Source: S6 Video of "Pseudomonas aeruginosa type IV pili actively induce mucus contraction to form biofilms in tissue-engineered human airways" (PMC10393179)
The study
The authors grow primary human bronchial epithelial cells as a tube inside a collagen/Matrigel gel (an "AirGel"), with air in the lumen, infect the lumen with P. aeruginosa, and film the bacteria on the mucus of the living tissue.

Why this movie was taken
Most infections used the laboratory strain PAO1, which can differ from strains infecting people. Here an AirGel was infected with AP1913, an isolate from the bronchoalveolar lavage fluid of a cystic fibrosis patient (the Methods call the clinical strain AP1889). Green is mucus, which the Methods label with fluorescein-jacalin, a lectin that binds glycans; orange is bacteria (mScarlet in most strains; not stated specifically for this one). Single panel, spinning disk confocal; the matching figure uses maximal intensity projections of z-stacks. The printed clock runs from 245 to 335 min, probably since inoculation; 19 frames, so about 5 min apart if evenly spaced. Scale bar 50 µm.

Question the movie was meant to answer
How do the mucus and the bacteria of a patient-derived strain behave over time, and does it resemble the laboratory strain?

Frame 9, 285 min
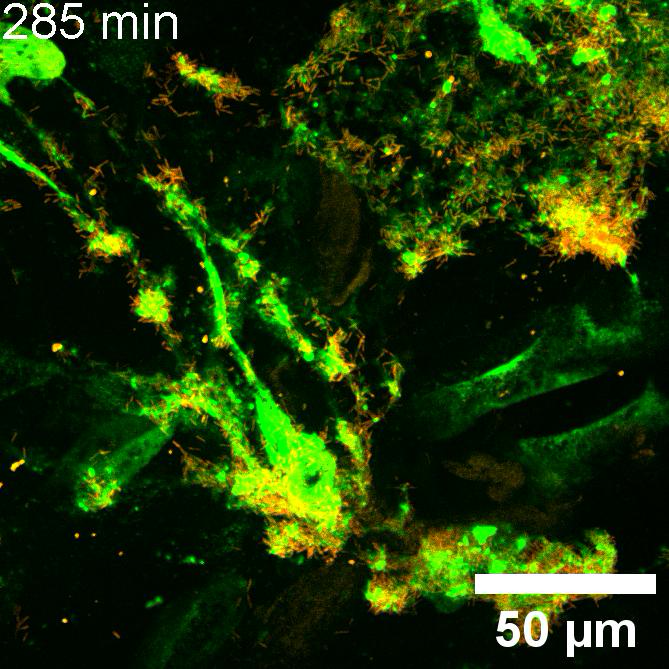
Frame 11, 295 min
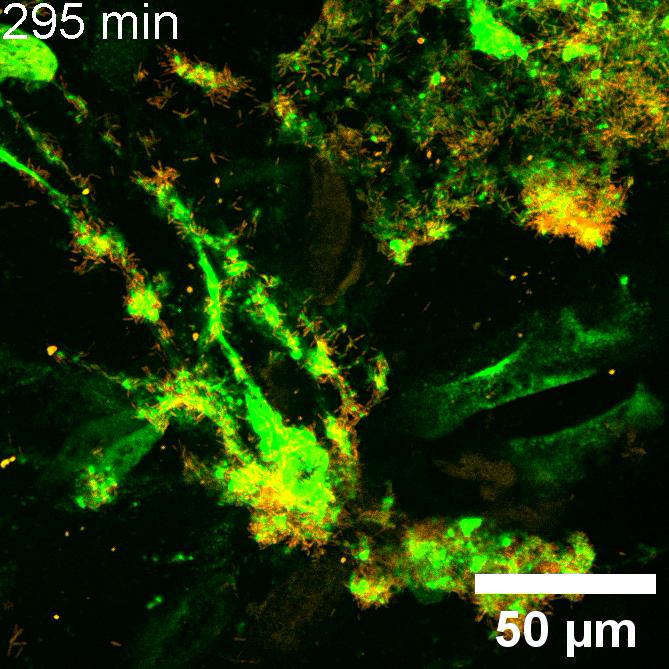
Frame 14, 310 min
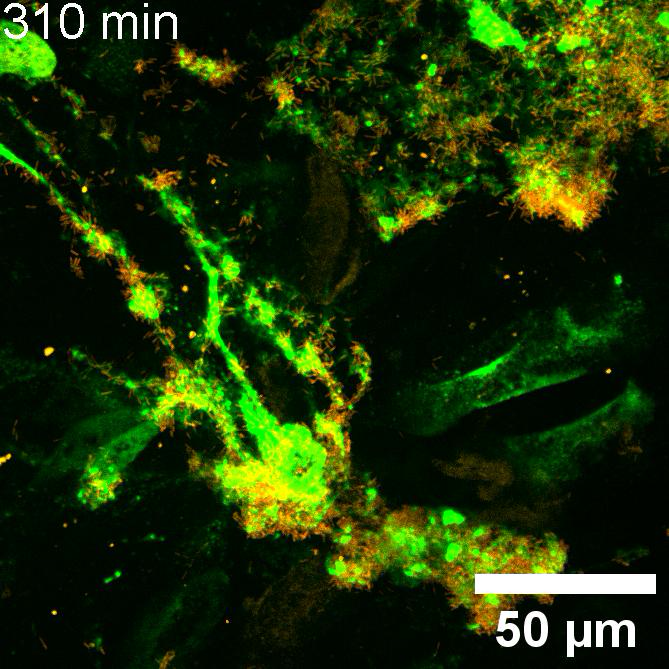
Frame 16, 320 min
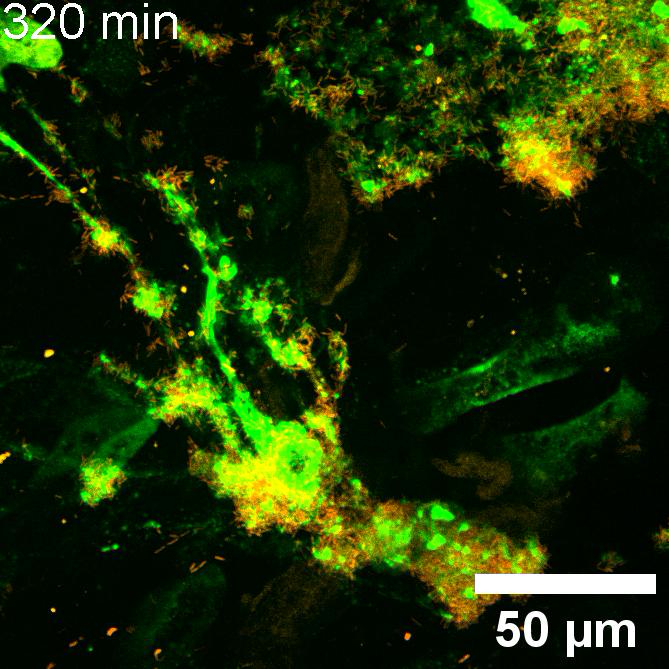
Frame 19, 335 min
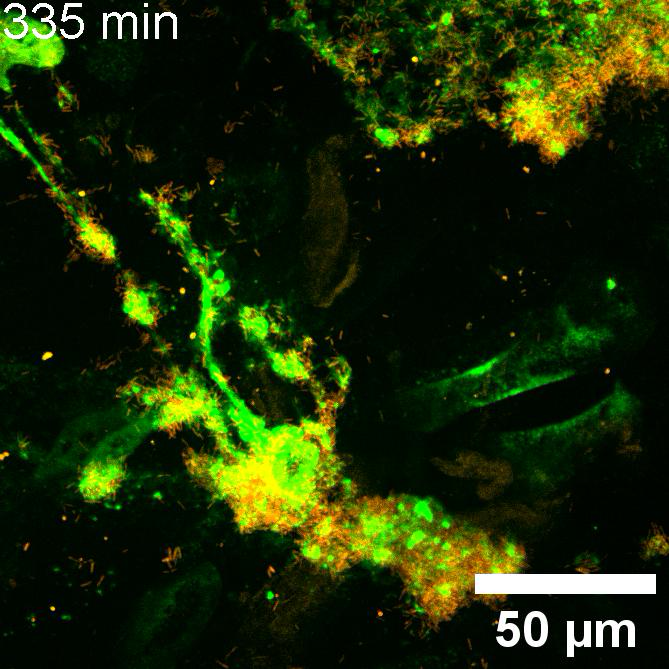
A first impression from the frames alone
Carpet contraction is jerky, suggesting serial failure of adhesions. Seen: the carpet edge steps inward between 280 and 285 min and draws out a thread, which has parted by 290 min. The edge moves slowly until about 305 min, speeds up, then leaps with a new heading at 325-330 min while strands across the gap move the other way. Inference: simple elastic relaxation should decay, whereas steps, acceleration and a sudden change of heading resemble stick-slip or successive release of anchors under sustained load. The timing of mucus detachment might then depend on adhesion strength as much as on bacterial force.

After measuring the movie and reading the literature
Bacteria-laden mucus sheet retracts in uneven bursts
In one movie, a mucus sheet covered by a patient's Pseudomonas pulls away unevenly, in two speed pulses, and later swings sideways while mucus strands across the gap move the other way; a snapped tether is a plausible cause that was not seen.

In this airway a sheet of mucus crowded with a patient's Pseudomonas draws back, leaving bare epithelium. Does it retract smoothly, or in bursts as attachments fail? The evidence is one movie. The decisive tests (fast imaging, thread cutting, tracer beads) cannot be run, and the one available check went against the idea: the only visible rupture was followed by slowing.

The motion is uneven after drift is removed using cells and debris stuck to the epithelium. The sheet's corner moves 0.5-2.5 µm per 5 min early on, steps to 3.8 at 280-285 min, relaxes to about 1.5, then climbs from 2.7 to 7.5 between 305 and 330 before halving. Dense flow shows the same two pulses, so a simple decaying relaxation does not fit.

Two parts of the original description need correction. The 280-285 step coincides with the largest shift of the whole field (about 1.9 µm); a real step remains, but a disturbance of stage, gel or fluid could have triggered it. And 325-330 is a change of heading, not a leap in speed.

Attachment is seen directly once. A green foot under the cluster is pulled into a thread that parts by 290-295 min and leaves a nearly still stub. Yet the cluster slows afterwards.

The last event looks more like a release. Four of four usable sheet points move up while seven of seven strand points move down, farther for points away from the mass that holds them. The sheet's left corner swings most. This suits an elastic strand let go at its far end. But no intact link is visible just before, and only three of seven strand points had earlier crept right, toward the sheet; three others moved up-left and one moved down. The tether is inferred.

The 20-minute acceleration matches no identified detachment. The sheet moves toward material beyond the frame, whose changing pull explains it about equally well. Frames 5 min apart cannot show stick-slip.

Elsewhere, one of ten tracks in the ΔpilH movie shows a similar pulse, while that movie dims. The PAO1 movie mostly decays, with imperfect drift tracking. In the ΔpilA movie mucus moves unsteadily without pili, so uneven speed alone is not a sign of contraction.

The paper says only that this strain contracted mucus much like PAO1; I found no bursts or ruptures described, though S9 Fig itself was not available. Recoil, breakage and tether-governed uneven motion are known for cilia- or flow-driven mucus. This is a plausible single example in bacteria-laden mucus, not a demonstrated mechanism.

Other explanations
(a) Mechanical disturbance (stage, gel or fluid) causes the 280-290 step: about 0.45 for that step. For: it coincides with the two largest field shifts, landmarks disagree by up to about 4 px (1 µm) so tissue may deform, and mucus on both sides of the gap moves. Against: the sheet moves 2-4 µm relative to nearby epithelium, and local compaction rises from about -0.5% to -3.0%.

(b) Changing pull from mucus outside the frame, without anchor failure, drives the 305-325 acceleration: about 0.5 for that phase. For: the whole sheet and the upper-left cluster go upward together and leave the frame. Against: it does not by itself explain the opposed strand motion.

(c) Flow pulse in fluid or mucus: about 0.2. For: S7 without type IV pili shows faster, equally unsteady mucus motion. Against: sheet and strands move oppositely at 325-330 and stuck debris stays. Not tested with free tracers.

(d) Rising bacterial force or growth: about 0.1 for the pulses. Against: speed rises about fourfold in 20 min, then halves in 5 min.

(e) Pure artefact (drift, focus, timing): below 0.05 for the 305-335 pulse.

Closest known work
Nearest: PMC10661087 (opened, passages). A model with breakable bonds to goblet-cell threads reproduces strong velocity fluctuations of mucus strands, and cites measured variable velocity. Same: tether release gives unsteady motion. Differs: flow-driven strands, no bacteria.

PMC9060506 (opened, passages): CF pig mucus strands recoil abruptly; strands stretch, break and are released. Same: elastic tethered mucus. Differs: cilia-driven, cm scale, no bacteria.

PMC10393179 (opened; source): same system and contraction. Differs: no kinetics of steps or detachment.

PMC4263163 (opened, passages): single P. aeruginosa cells alternate slow pulls and fast slingshots. Differs: single cells, seconds, no mucus.

PMC5596833 (abstract only): goblet-cell mucin proposed to anchor mucus bundles.

What is left as new: one example of a thread rupture and one opposed-motion event in bacteria-laden mucus. Searches in checks found no paper on this.

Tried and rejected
Raw corner displacement at 280-285: rejected, about half its x component is field shift. A 325-330 speed leap: rejected; heading changes instead. Late affine strain of the sheet shows apparent stretching (+0.4 to +5.6% after 315), which counts against simple contraction; dense-flow local divergence instead shows compaction (-1.4 to -4.5%). They disagree while the sheet leaves the frame, so neither is relied on. Big green blob track after 315: not used (correlation 0.45). Hidden longer interval: rejected. Faint filament in the gap at 320-335 as the tether: not shown to link the two sides. S5 peaks at 25-35 min: rejected, drift reference failed; a slow rise in S5's lower-left mass by dense flow (0.6 to 2.3 to 1.2) is unreliable for the same reason. S9 dense-flow speeds failed and were replaced by point tracks. S7 'R' track: rejected (correlation 0.39).

